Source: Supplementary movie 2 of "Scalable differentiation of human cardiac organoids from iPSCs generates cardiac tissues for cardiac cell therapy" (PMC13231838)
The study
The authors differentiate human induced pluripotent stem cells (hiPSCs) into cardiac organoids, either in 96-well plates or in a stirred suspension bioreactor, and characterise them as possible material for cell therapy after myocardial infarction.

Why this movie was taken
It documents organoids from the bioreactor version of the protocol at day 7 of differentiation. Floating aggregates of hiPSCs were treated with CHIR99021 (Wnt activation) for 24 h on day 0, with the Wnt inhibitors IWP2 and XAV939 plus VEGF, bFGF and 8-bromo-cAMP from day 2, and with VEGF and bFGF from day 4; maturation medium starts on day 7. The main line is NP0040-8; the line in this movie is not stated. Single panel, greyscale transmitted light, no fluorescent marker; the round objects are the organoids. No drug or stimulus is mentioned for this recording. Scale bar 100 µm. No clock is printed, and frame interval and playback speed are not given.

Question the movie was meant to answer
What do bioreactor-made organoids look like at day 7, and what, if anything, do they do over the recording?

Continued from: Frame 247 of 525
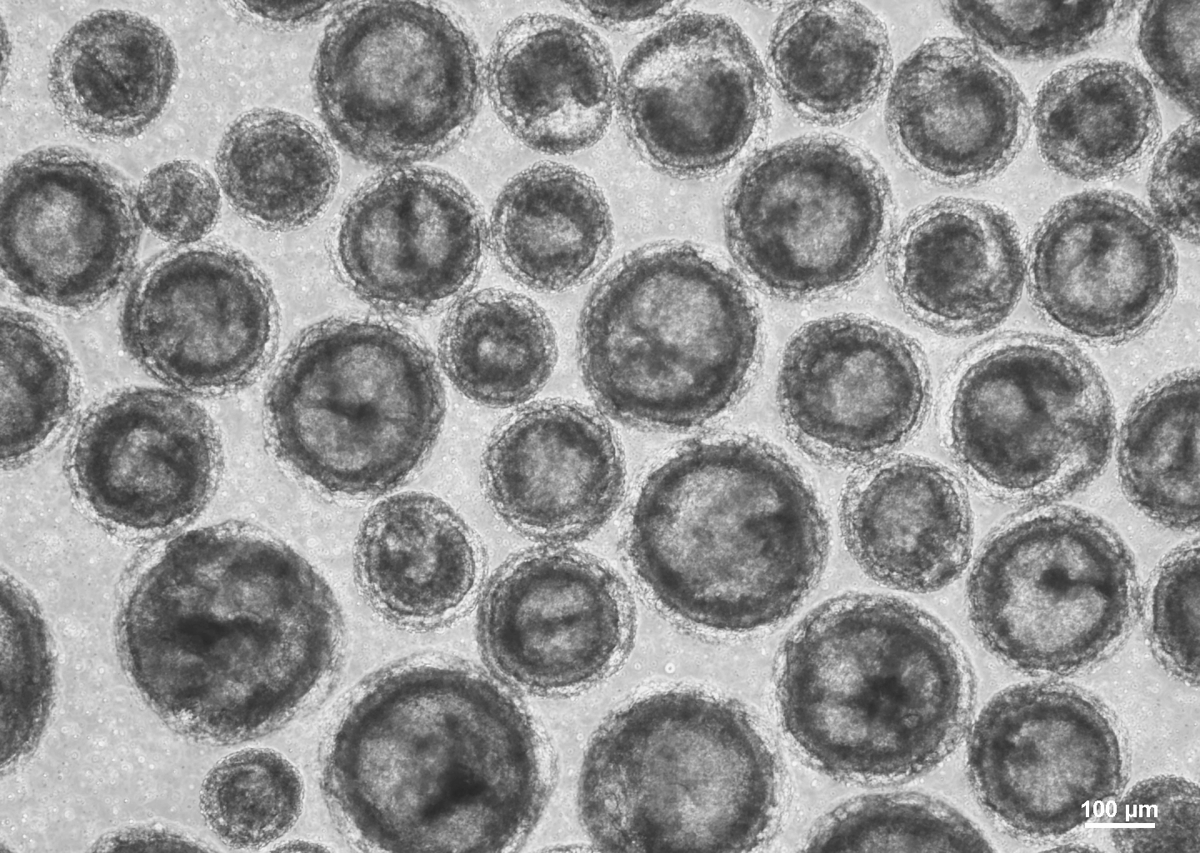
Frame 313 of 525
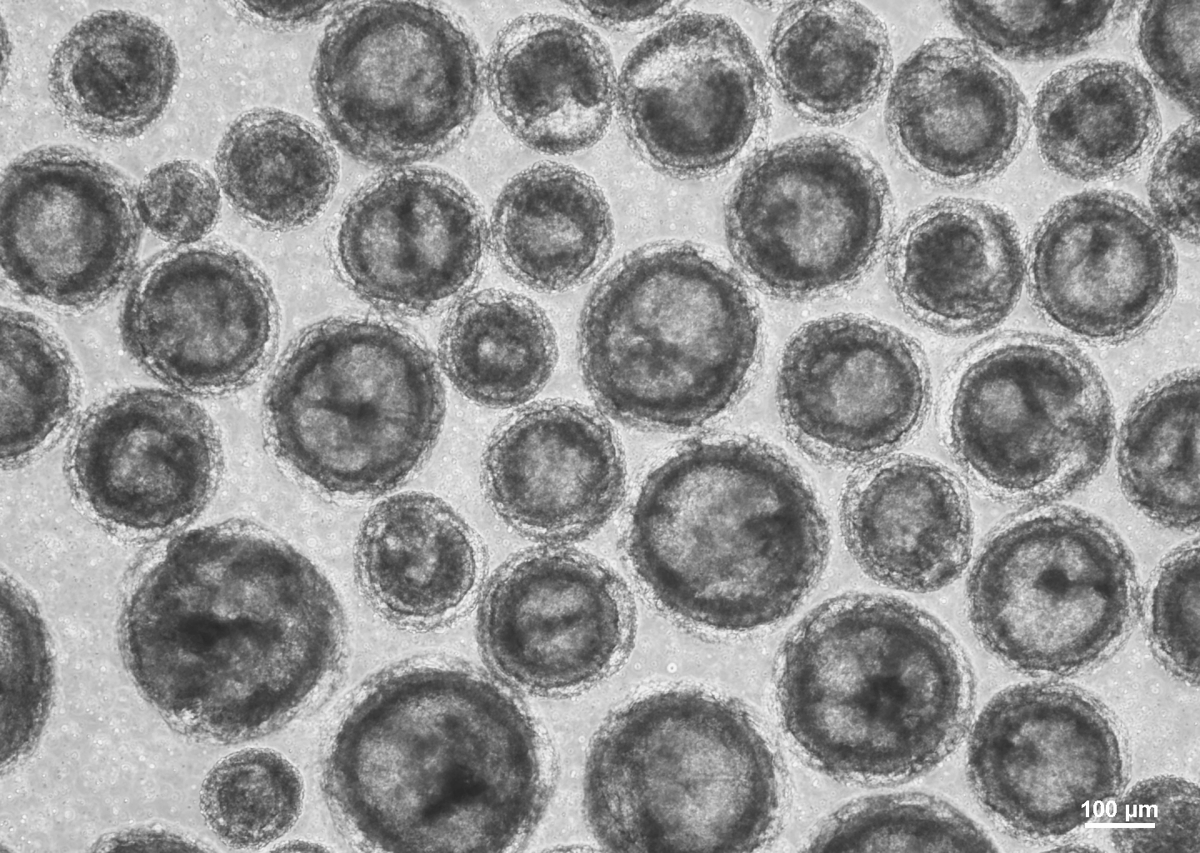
The pale-centred organoid at the lower edge keeps its rhythm. It relaxes by about 256, contracts again from about 281 at full size, peaks near 292 with the interior lines blurred, and is back at rest by 313. Each return to the same place fits contraction followed by calcium removal and elastic recoil. The force appears inside the body: parts of the wall move inward by 8 to 12 µm while the whole slides only 2 to 3 µm.

The central organoid contracts near 267 and again from about 308. One side of its wall moves inward by up to 4 µm and the dense wedge shifts with it, so the wedge's small movements are part of a beat. The thick-walled organoid beyond it peaks near 257 and 312, its inner wall closing by up to 5 µm while its outer border moves about 0.5 µm. All the regular organoids beat within this interval.

The large organoid beside the widest gap recovers from the beat that began near 246 and starts another near 303. It rocks by 1 to 2 µm with each and creeps about 4 µm further, so slow settling or rolling continues beneath the beat.

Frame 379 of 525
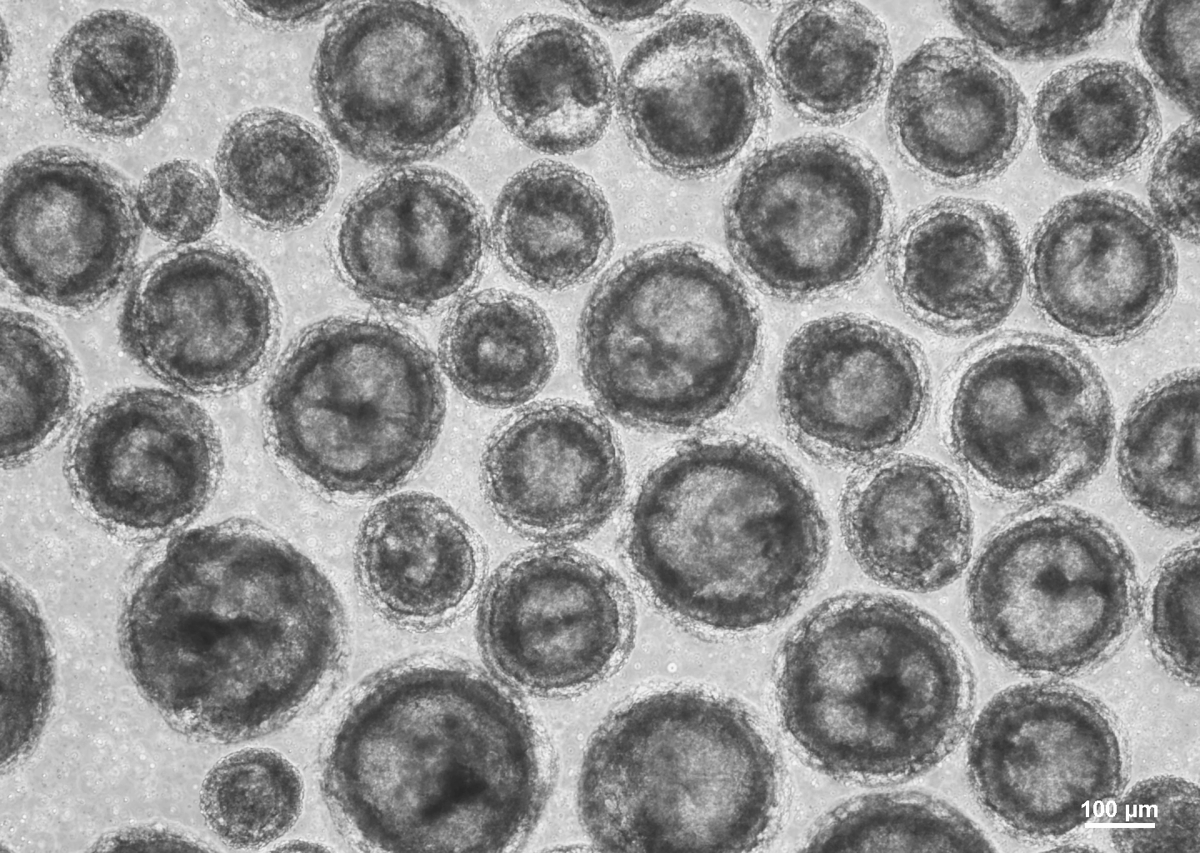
The pale-centred organoid at the lower edge contracts from about 324, rests with its lines clear by about 357, and starts again near 371, so it is displaced at 379. Its starts remain about 45 frames apart, a regularity that a pacemaker-like group of young cardiomyocytes would give through spontaneous depolarisation, calcium entry and myosin pulling.

The rest of the culture is beating too, at rates that are not shared. The central organoid peaks near 322 and begins again near 367; the ring-shaped one above it peaks near 338, about 51 frames after its last; a compact small organoid at the far border tightens near 366, about 65 frames after its last; the fastest, a small one to one side of the drifting body, peaks near 343 and 379. Small bodies can be either fast or slow, so size alone does not set the rate. Differences in the share of pacing cells are one possible reason, but this is a guess.

The large organoid beside the widest gap, now nearly stationary, relaxes from one beat and starts another near 366, about 60 frames later. With drift almost gone, this slow pulse stands out as its own contraction.

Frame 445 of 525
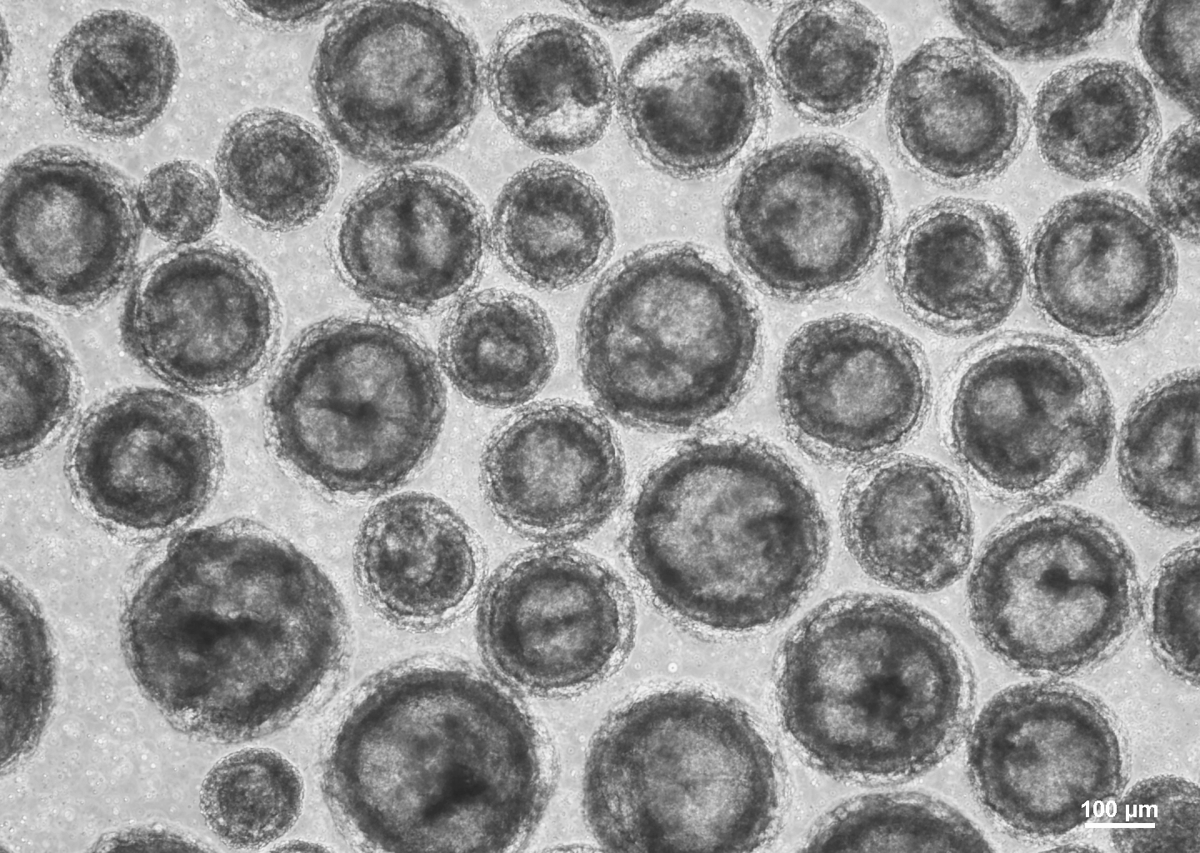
The pale-centred organoid at the lower edge comes to rest by about 401, contracts from about 416, is most displaced near 430 to 434, and is back by 445. This is the timing its earlier beats predicted, at about 45 frames. The body spends slightly longer at rest than displaced, as expected if each contraction is followed by relaxation and slow diastolic depolarisation, although movement alone cannot show the calcium or voltage behind it.

The central organoid contracts near 382 and 439, and its dense wedge moves with the wall each time. Between beats it also turns very slowly, by a small fraction of its circumference, so its resting view drifts. The thick-walled organoid beyond it closes its inner wall near 425, and the compact small one at the far border tightens near 429. Every regular organoid peaks at least once here, and neighbouring bodies still keep different times.

The large organoid beside the widest gap recovers, then tightens again from about 428 with local movements of up to about 4 µm. It returns only part of the way in position, creeping 1 to 2 µm further, so it is both beating and settling.

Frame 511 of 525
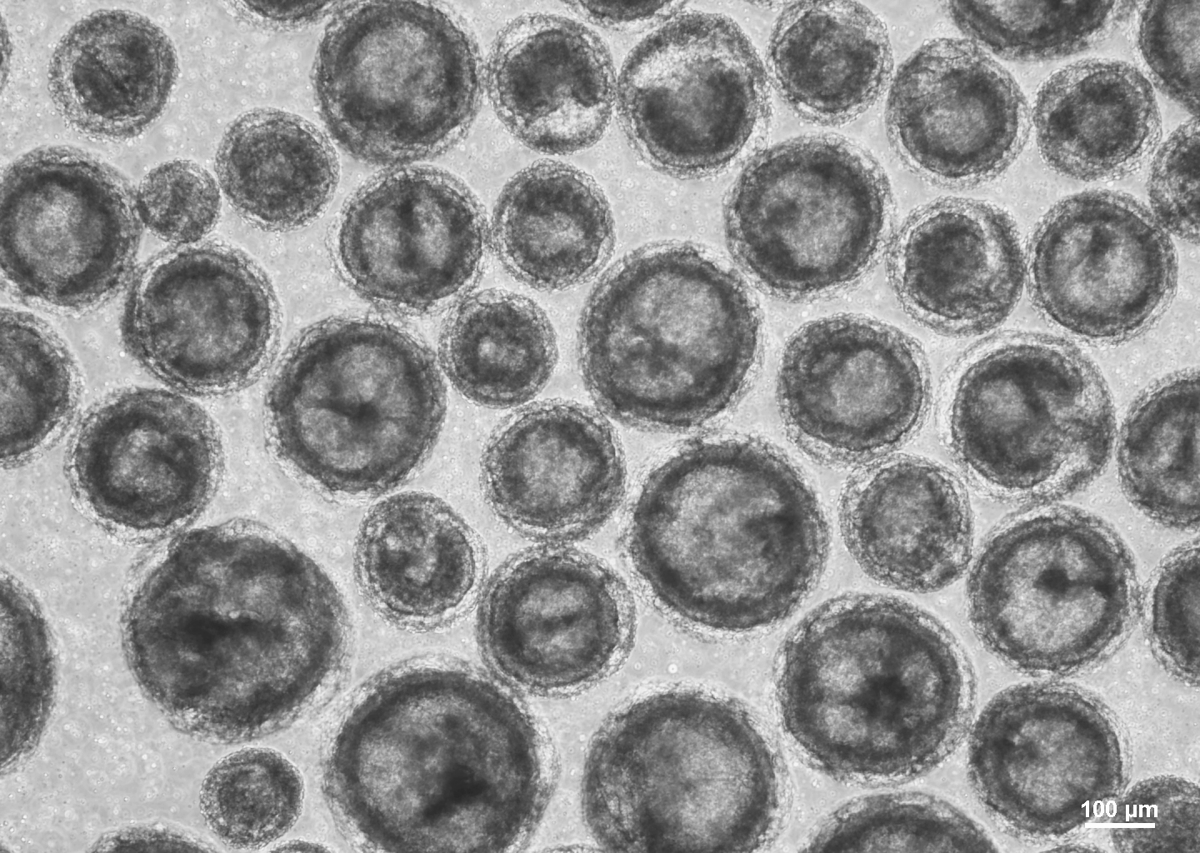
The pale-centred organoid at the lower edge completes one beat and begins another. It starts to move near 463, is fully displaced by about 478 with its interior lines blurred, rests again by 500, and at 511 is just starting the next contraction. Each still follows the last by about 45 to 48 frames, so one pacing group has probably governed this body throughout.

The central organoid's wedge is dark and pointed at rest near 478, is pulled with the wall as the organoid contracts from about 483 to 497, and recovers its pointed form by 511. That return makes it part of the beat, on top of a slow turn that changes the resting view. A smaller neighbour of the central organoid peaks near 504, about 70 frames after its last beat and later than its usual 60 or so, so some rhythms wander, as can happen in young tissue whose diastolic depolarisation is not fully stable.

The large organoid beside the widest gap starts another slow beat near 487. Nearly all the regular organoids contract in this interval. The few bodies with only faint movement may beat weakly or be nudged by their neighbours, which a calcium or sarcomere marker would be needed to separate.

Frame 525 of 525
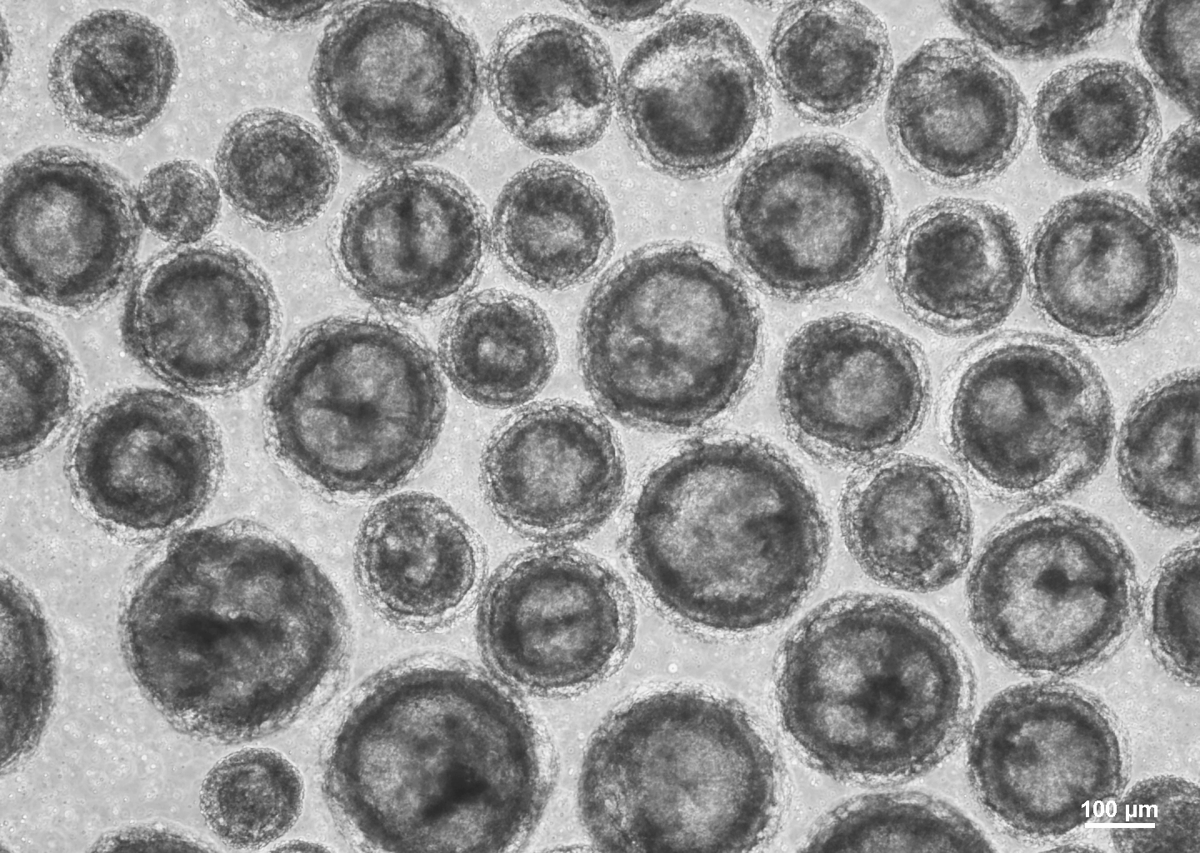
The pale-centred organoid at the lower edge contracts as the recording ends. Between about 511 and 525 its body slides a few micrometres to its usual displaced position, the fine interior lines blur, and parts of the inner wall move by 8 to 11 µm. It has not relaxed by the last frame. This start comes about 48 frames after the previous one, close to its usual spacing, so the rhythm holds to the end.

The large central organoid rests with its pointed wedge unchanged, between beats. The large organoid beside the widest gap eases back by 1 to 2 µm after its own latest contraction, and keeps its folded ridge. Different phases in the same few frames again suit independent pacing.

Overall, bioreactor organoids at day 7 are compact, unequal in size and internally varied, and most of them beat. The wall moves inward far more than the outer border does, as expected for contracting muscle around a soft or hollow core. Which cells contract, and the calcium and voltage behind each beat, remain untested here, and without a frame interval no true rate can be given.

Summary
Organoids at day 7 are separate, compact bodies, mostly with a loose outer cell layer, a dense wall and a paler interior crossed by folds or bridges. Most of them beat. Of 34 followed, 26 contract and relax at regular spacing throughout, and the drifting large organoid makes 27. Each keeps its own time, from about 37 to 66 frames per beat, and neighbours are out of step. That suits young cardiomyocytes which depolarise spontaneously and are coupled by gap junctions within an organoid but not between organoids; in another stirred hiPSC culture contraction was first seen at day 5 (PMC11251028). The strongest, a pale-centred organoid at the lower edge, makes twelve contractions about 45 frames apart, the last still under way at frame 525. Inner walls move inward by 2 to 12 µm at most, while outer borders usually move a micrometre or less on average.

The large organoid beside the widest gap also drifts 45 to 50 µm before about frame 200, turning and widening by about 3%. A slow beat of about 58 frames runs through that drift and continues after it, so drift and beat are probably separate.

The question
The movie answers both parts. Frame 1 shows near-spherical, unequal bodies, roughly 120 to 330 µm across, many apparently hollow or sparsely filled, and this organisation persists to frame 525. What they do is beat spontaneously and independently. Good views are the pale-centred organoid at rest at 500 against contracted at 525, and the thick-walled organoid beyond the central one at 299 against 312. Different rates in adjacent bodies, and walls closing from opposite sides, argue against rocking, flow or stage movement as the general cause. The 96-well companion movie also shows rhythmic contraction that is not in step between organoids, so beating is not special to the bioreactor. No true rate can be given without a frame interval, and a few organoids move too faintly to separate weak beats from nudging by neighbours.

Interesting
First, rates differ nearly twofold in one dish. Differences in pacing-cell share, maturity or ion-channel expression could cause this. I am sure of the different rates, unsure of the reason. Calcium or voltage imaging with a clock, then HCN4 staining or an If blocker, would test it; blebbistatin should stop the motion if it is muscle.

Second, the inner wall moves much more than the outer border, around pale interiors crossed by dense ridges. In other organoids a paler core in transmitted light marked a forming chamber (PMC9773542), but loss of central cells is an alternative here. I am sure of the motion, unsure of a true lumen. Optical sections of cleared organoids stained for cardiac troponin T, endothelial markers and cleaved caspase-3 would separate these.

Third, a translucent layer of rounded cells surrounds most organoids. It might be supporting, epicardial-like or endothelial cells, or cells being shed. The layer is clear but its identity is a guess. Staining for WT1, CD31 and a viability dye, plus lineage tracing, would help.

